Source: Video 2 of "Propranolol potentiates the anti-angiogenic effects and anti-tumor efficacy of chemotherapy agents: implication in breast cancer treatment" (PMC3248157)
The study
The authors test the beta-blocker propranolol, alone and with 5-fluorouracil or paclitaxel, on proliferation of human cell lines, on endothelial cells in Matrigel assays, and on breast tumours in mice.

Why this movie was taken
It belongs to a set of four comparing HMEC-1 cells (a human microvascular endothelial line) seeded on Matrigel with no drug (Video 1), 10 µM propranolol (Video 2), 10 nM paclitaxel (Video 3) or both drugs (Video 4). This one is probably 10 µM propranolol, possibly no drug. Single greyscale panel, apparently transmitted light with no fluorescent marker; 5X objective, 37°C and 5% CO2. One picture every 5 min for 9 h from the start of drug treatment; elapsed time (h:min:s) is printed top left. No scale bar.

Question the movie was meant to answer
How do the shape, position and arrangement of the endothelial cells on Matrigel change, if at all, over 9 h under this condition?

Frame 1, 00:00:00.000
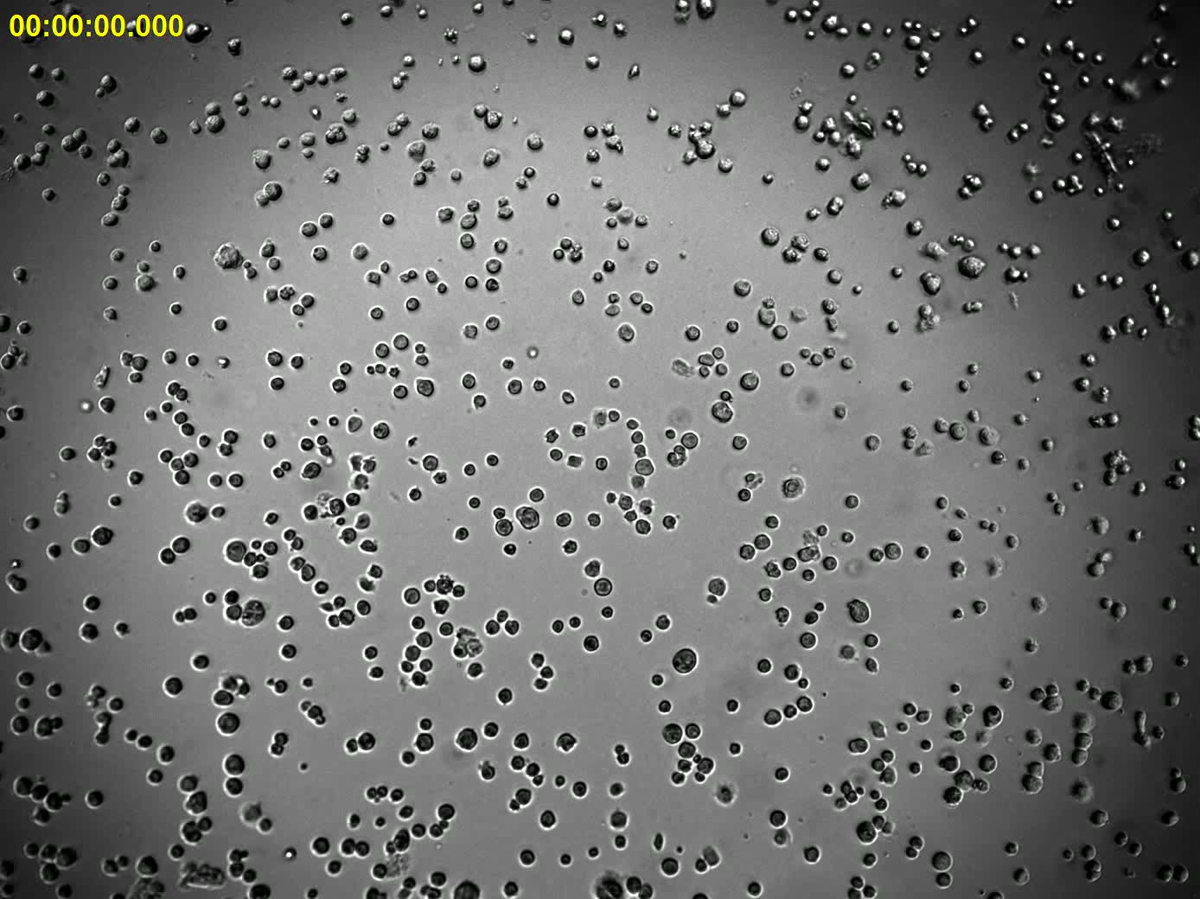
HMEC-1 cells are human microvascular endothelial cells, and Matrigel is a soft gel of basement-membrane proteins, mainly laminin and collagen IV, with bound growth factors. On this gel, endothelial cells normally grip laminin through integrins, send out protrusions, pull on the matrix with actomyosin, and use the resulting tension and cell contacts to line up into cords that enclose open spaces. This happens within hours and depends on migration and rearrangement far more than on division. The movie asks whether that program runs under this condition, probably 10 µM propranolol. The drug blocks β-adrenergic receptors, which signal through cAMP; with no added agonist evident, any effect could come from blocking low-level receptor signalling or from actions beyond the receptor.

At the start, the cells have not yet organised. Nearly all are round and separate or in pairs and small clumps, as expected of cells recently detached and seeded, with cortical tension still outweighing adhesion. A few have irregular or angular outlines, which could be early protrusions, blebs or damaged cells; one frame cannot separate these. Cells are scattered across the whole gel, many within a few diameters of a neighbour, so contact is within reach once they extend. No cords or enclosed spaces exist, giving a clean baseline.

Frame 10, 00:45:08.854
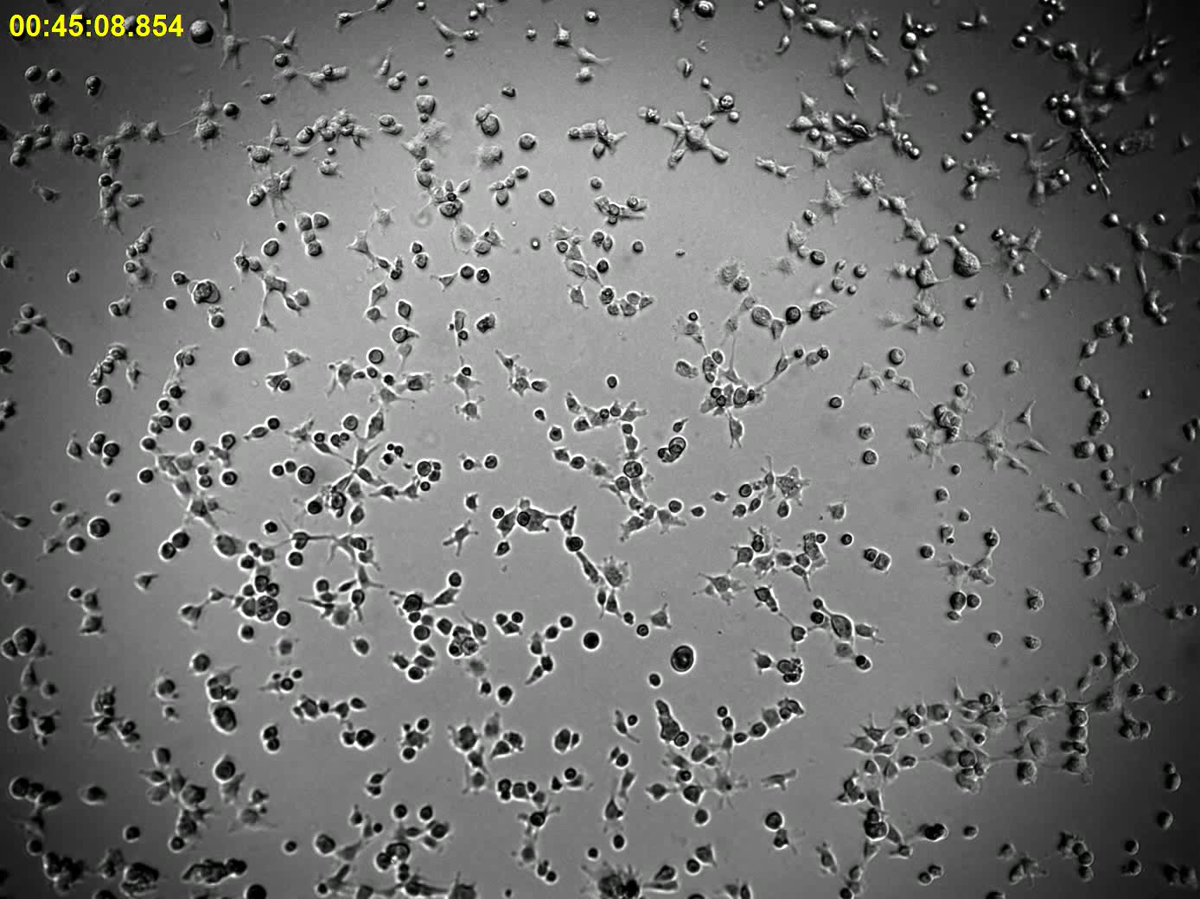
The cells have moved from settling to gripping the gel and reaching for neighbours. By about 10 min a few flatten and grow ragged edges. By 20 min many bear short spikes, and from 30 to 45 min many become spindle- or star-shaped, with tapered processes touching cells one or two diameters away. A start this quick suggests they use integrins and actin already in place, with Rac- and Cdc42-driven polymerisation probably pushing the protrusions out; neither is visible here.

Rows of neighbours now join into short chains, and left of centre several elongated cells converge on one point, as expected if they pull on each other or on shared, strained matrix. Chance closeness at seeding also helped, since many chains follow earlier clusters. Cords remain short, with no continuous network.

The response is uneven: many cells are still round, perhaps slow to attach, sitting on others or not viable. If propranolol is present, it has not prevented adhesion, protrusion or first contacts; whether it slows them needs the control.

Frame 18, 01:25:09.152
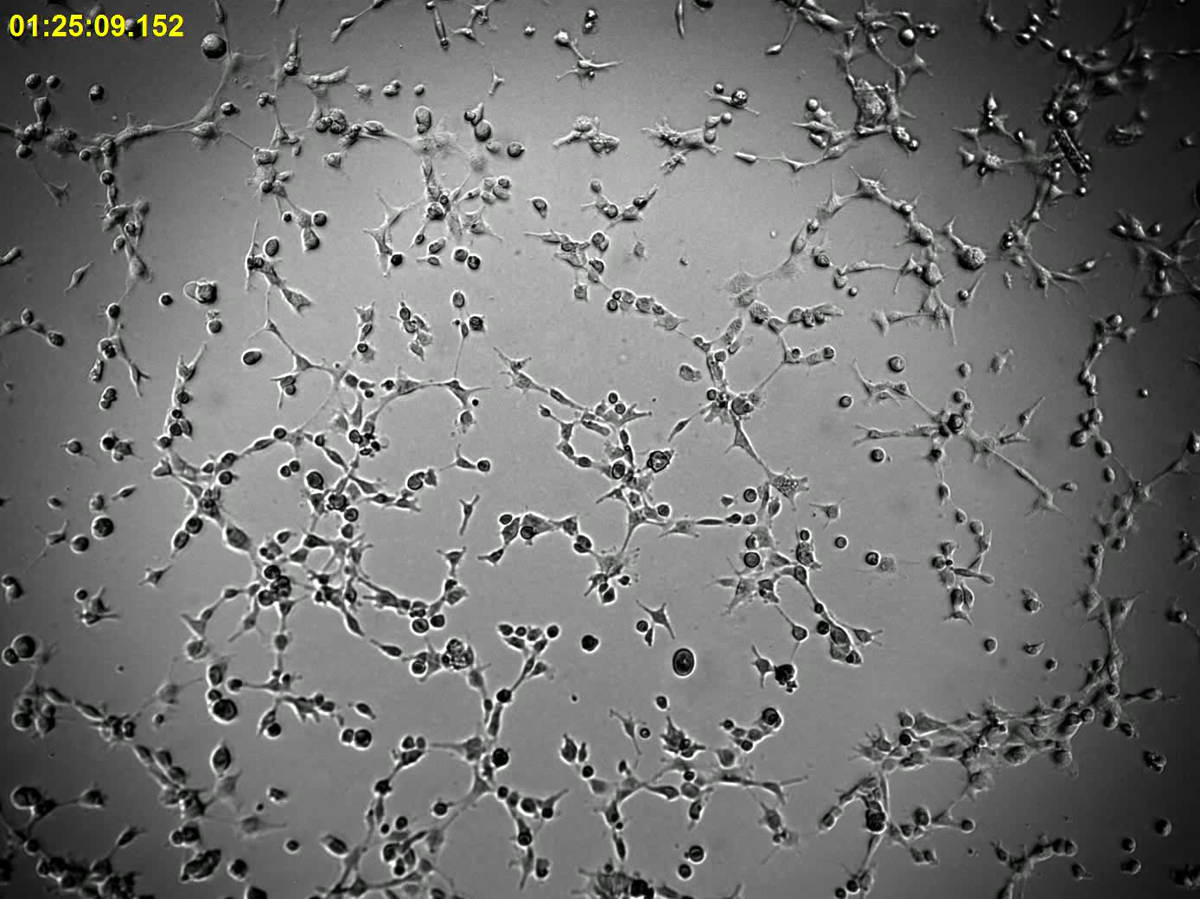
The cells are now linking their short chains into branching cords, the first outline of a network. Left of centre, neighbours stretch into spindles joined end to end and bound partly enclosed spaces. Below centre, scattered, mostly round cells become a forked cord by about 1 h 05 min, and the loose band at lower right draws into a denser strand. Cells move and lengthen toward one another while the spaces between them clear, so rearrangement explains this; 40 minutes is too short for division to contribute much. Probably actomyosin tension strains the gel between cells, giving neighbours a mechanical track, while cadherin junctions hold the ends together.

Links are still being tested: left of centre, two cells bridge at about 1 h 05 min, then separate by 1 h 25 min, presumably because the contact could not bear the pull. Many cells stay round, some as passengers on cords, others isolated. If propranolol is present, it has not blocked early cord assembly.

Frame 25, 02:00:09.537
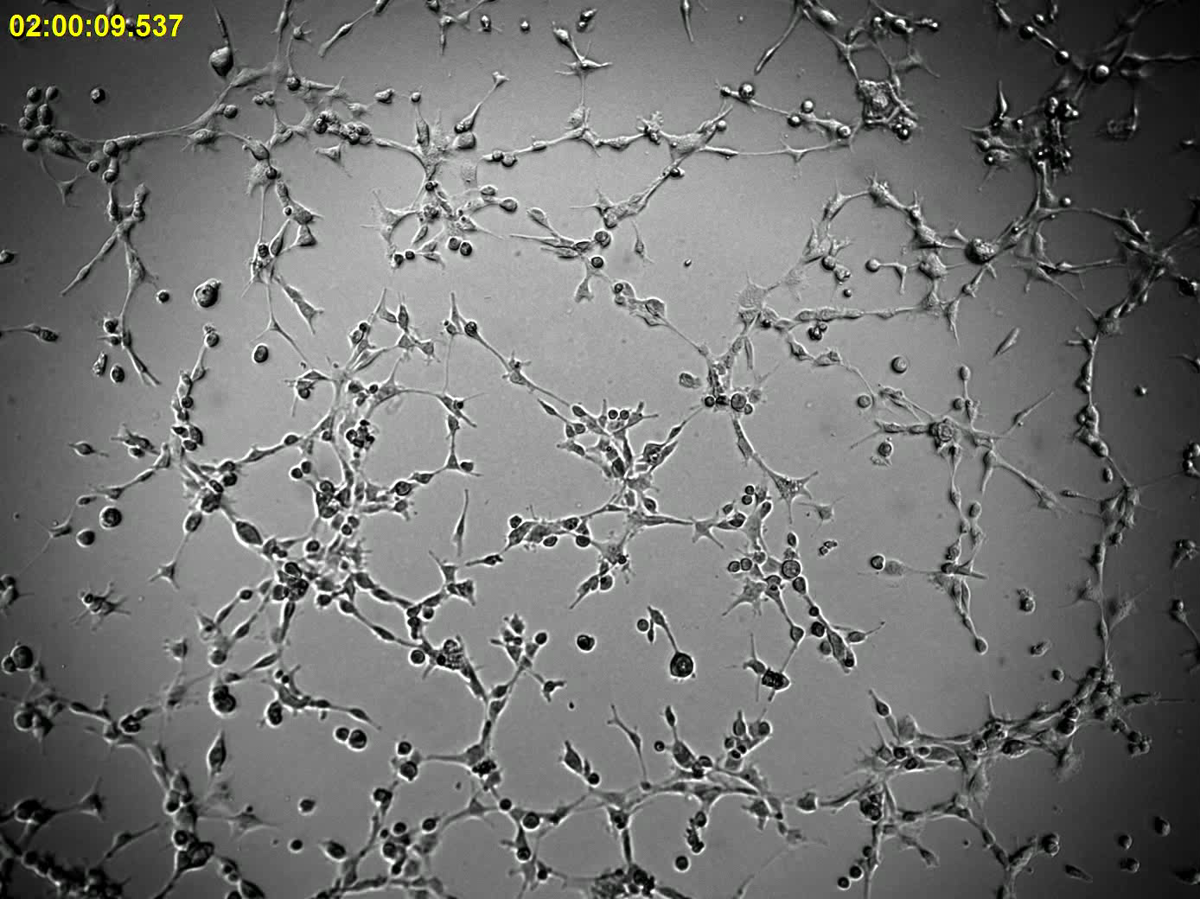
The cells are now joining separate cords into a network and closing meshes. Left of centre, cells along one side of an open space link end to end by about 1 h 35 min, and cells below them reach across by about 1 h 50 min, completing a polygonal ring. In the upper middle, isolated star-shaped clusters become a long, thin chain by about 1 h 40 min, and near the bottom, branches meet to connect the forked cord to the dense strand at lower right by 2 h. Cells bridge these gaps by stretching and shifting short distances, while most nodes stay in place, so the early clusters probably act as anchors against which actomyosin pulls. Fully closed meshes are still few, because many chains end freely.

One round, unattached cell carries a large bleb that changes position, suggesting strong cortical contraction with weak membrane anchoring, or cell damage.

If propranolol is present, it has not stopped mesh formation by 2 h; a subtler delay remains possible.

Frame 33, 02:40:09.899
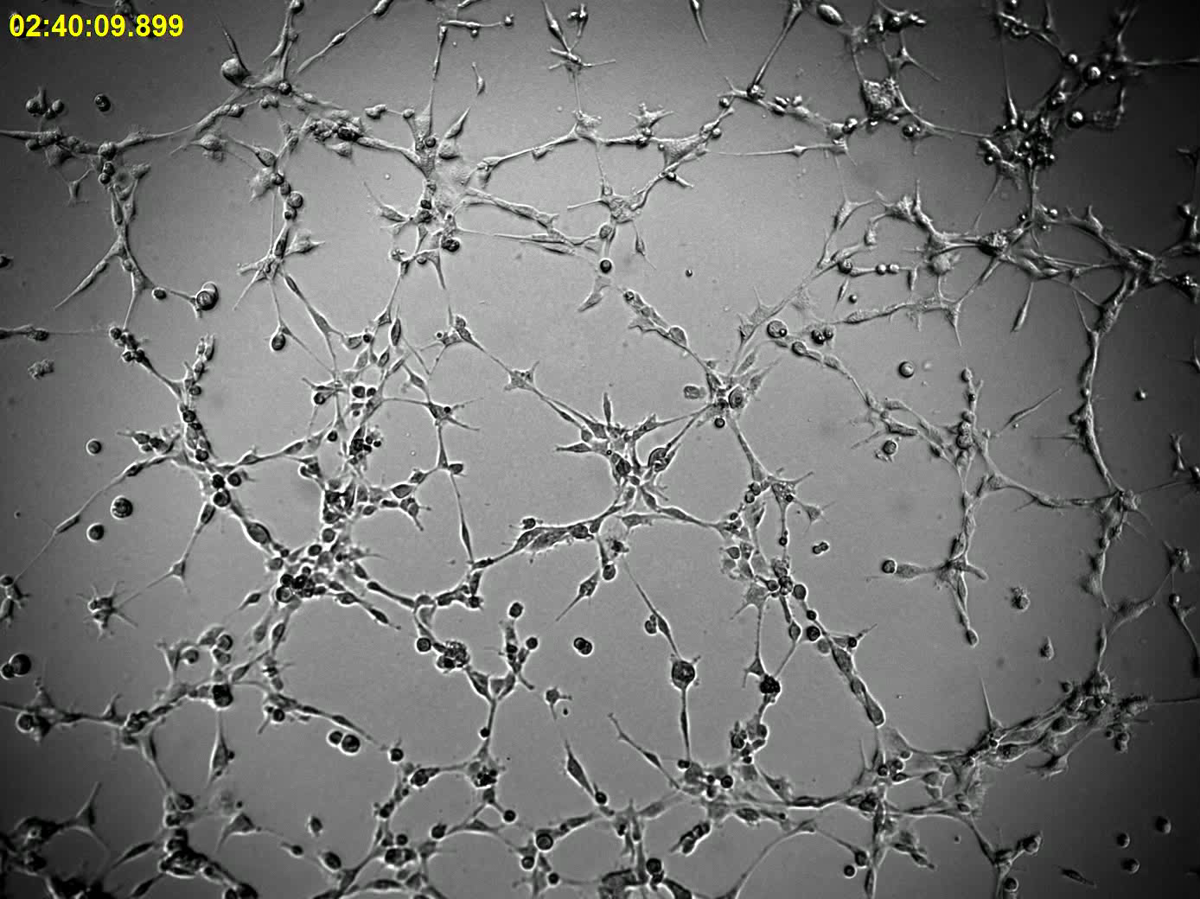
The cells are now joining neighbouring parts of the network with long, thin bridges, so larger open spaces become divided. Just right of the left network, a lone spindle cell stretches until its tips meet a node above and a cord below by about 2 h 20 min. Cells from the upper left also reach down to the left network, and the central cord on the right joins the dense lower strand. In the lower middle, a large round cell becomes the knot in a vertical strand by 2 h 40 min. These spans form mainly by cell elongation, probably guided by strained gel and then held taut by actomyosin.

The large bleb-bearing cell at left, probably the one noted earlier, joins a nearby cord through a small round cell between about 2 h 20 and 2 h 35 min. Its incorporation weakens the damage reading, although being round does not prevent recruitment.

Many links are only one cell wide, and some cells remain isolated. If propranolol is present, cells can still extend and connect; comparing rate or stability needs the control.

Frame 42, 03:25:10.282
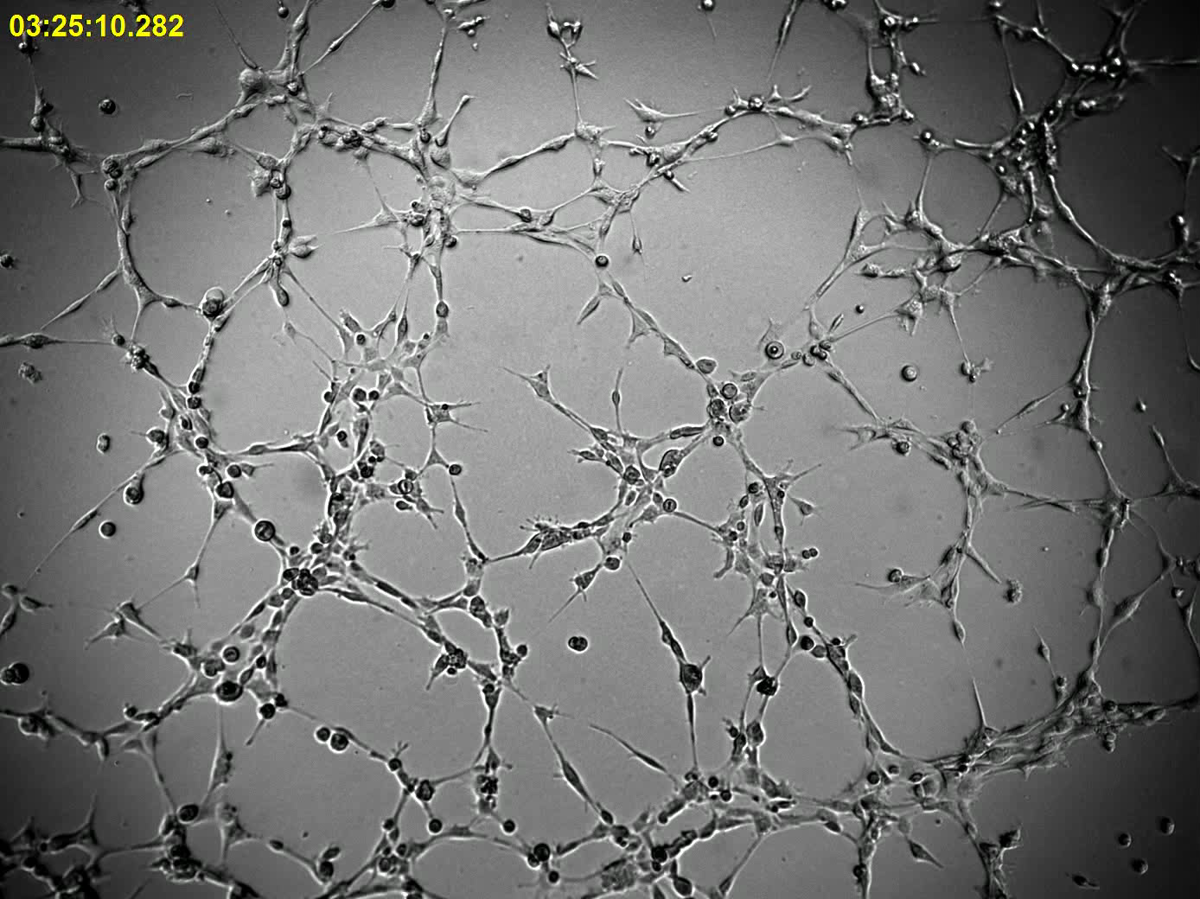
The network is now consolidating: the cells are packing loose cords into tighter ones while still adding and losing links. At lower left, scattered cells gather into a broad strand running up to the left network's main node, and the central star draws in toward the node on its upper right. Actomyosin contraction probably drives this compaction, with gel and cells pulled along together.

The bleb-bearing cell joins the strand below it by about 3 h, helping close a mesh. The right-hand star and the dense lower strand extend tapered processes toward each other, but no cord spans that gap yet. By contrast, the one-cell-wide bridge from the left network to the central star parts by about 3 h 10 min, leaving its cell attached only to the star. It probably failed under pull from both ends.

A large spindle cell in a left cord becomes round by about 3 h 10 min and shows a dark bar across its middle by 3 h 20 min, as chromosomes lined up at metaphase would. A second round cell in the left network shows the same bar by 3 h 15 min. Both are probably in mitosis, so cells can divide without leaving the network, although no division is complete yet. If propranolol is present, contraction and remodelling continue.

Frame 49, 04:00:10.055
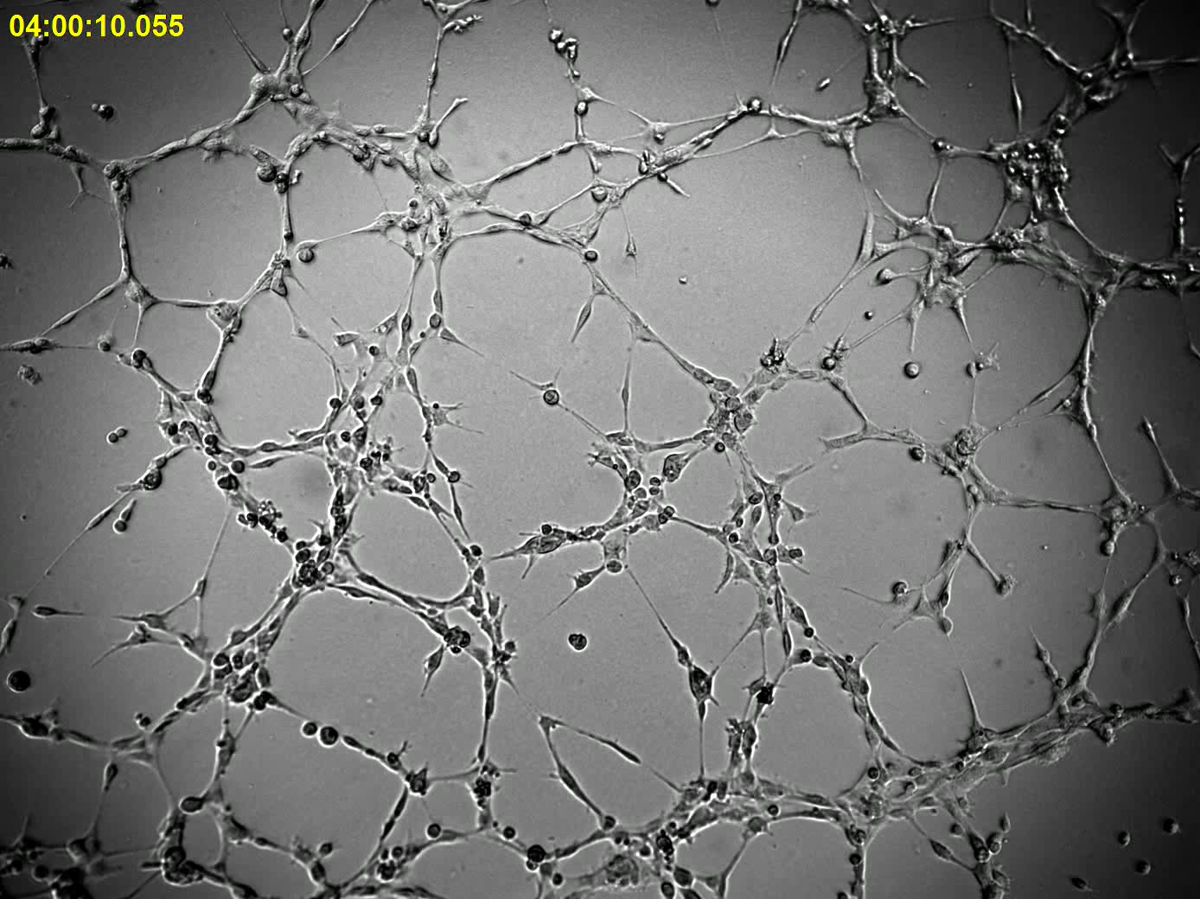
The network keeps tightening and repairing itself while cells probably divide within it. Cells still stretch across gaps: a spindle above the central star now reaches the diagonal cord overhead, which is continuous with the upper chain. On the left network's right flank, a spindle seems to lose its lower contact around 3 h 40 min and regain it by about 4 h, so a failed link need not be final when a neighbour stays within reach.

The large barred cell in the left cord stays round to 3 h 40 min, then breaks into a grape-like cluster of blebs by 3 h 50 min. The second barred cell, in the left network, blebs at about 3 h 40 min and leaves two round bodies side by side by 3 h 55 min, probably daughters. Rounding, a central bar and then blebs fit anaphase and cytokinesis, when relief of internal pressure raises blebs at the cell poles in other cell lines (PMC8065111). Apoptosis, in which caspase-cut ROCK1 also drives blebbing (PMC8087448), remains possible for the first cell, which is still a cluster at 4 h.

The bleb-bearing cell flattens into a cord junction, which argues that it is viable. If propranolol is present, the cells still reconnect under it.

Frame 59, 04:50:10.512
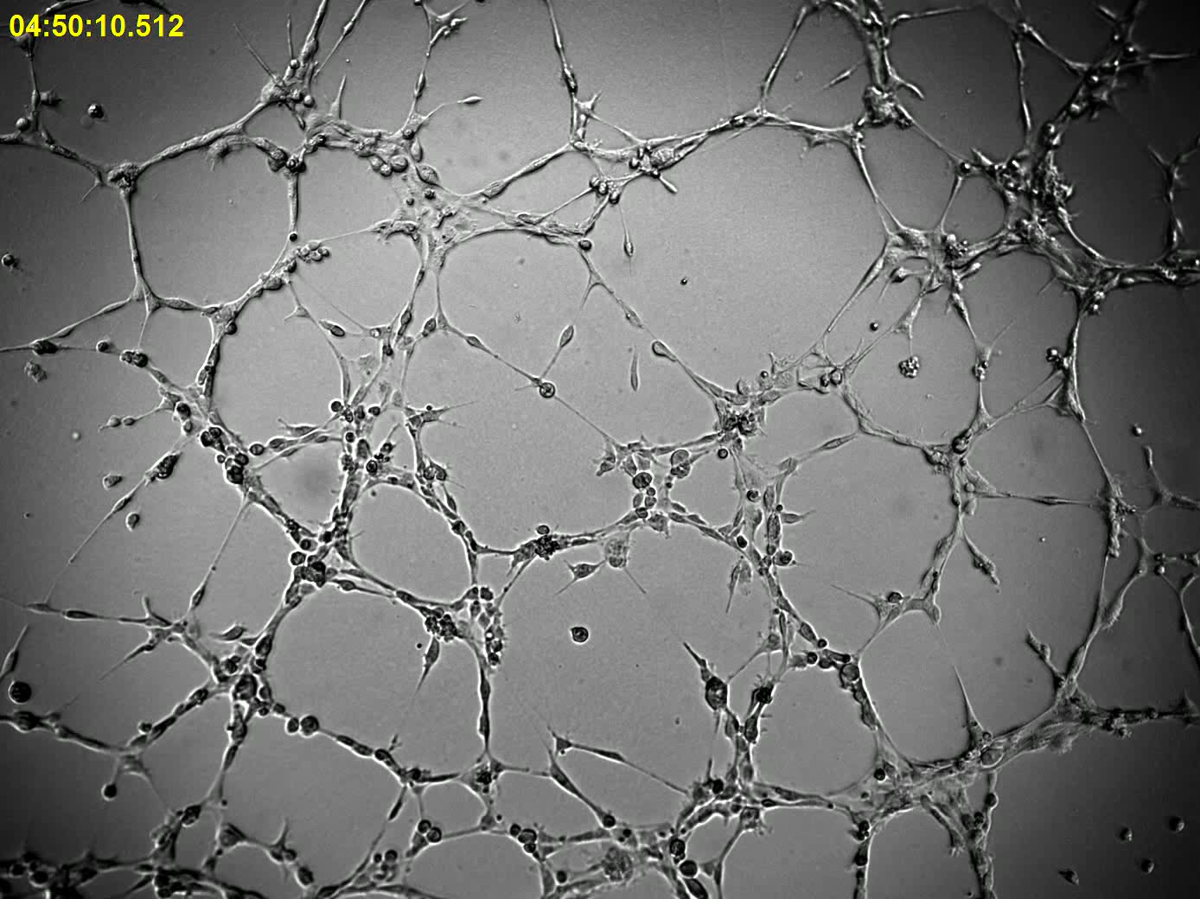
The cells are trading links, so the network coarsens as much as it extends. The central star's left arm thins to a thread, parts by about 4 h 05 min and rejoins the left network by about 4 h 20 min. Above it, a cell that rounded where the earlier bridge had broken becomes the knot in a new thin bridge from the upper-left network to the star. Elsewhere the diagonal cord parts by 4 h 50 min, stranding a spindle beside the gap, and the round knot cell of the lower vertical strand loses its tether to the star but catches the cord beside it. Probably tension concentrates in thin links, and thicker cords survive because many cells share the load.

The blebbing cluster in the left cord resolves into two bodies by about 4 h 15 min, which flatten into the intact cord by 4 h 30 min, so division fits best. A round cell between the central and right-hand nodes likewise blebs, forms two bodies by 4 h 10 min and spreads. At upper left, the lower of two paired cells shows a central bar to about 4 h 30 min, then breaks into lobes by 4 h 45 min: probably another division. The upper cell is a neighbour that has rounded up, not its daughter.

A round cell at right, just caught by a neighbour's thin process, turns grape-like at 4 h 45 min; division or death would fit.

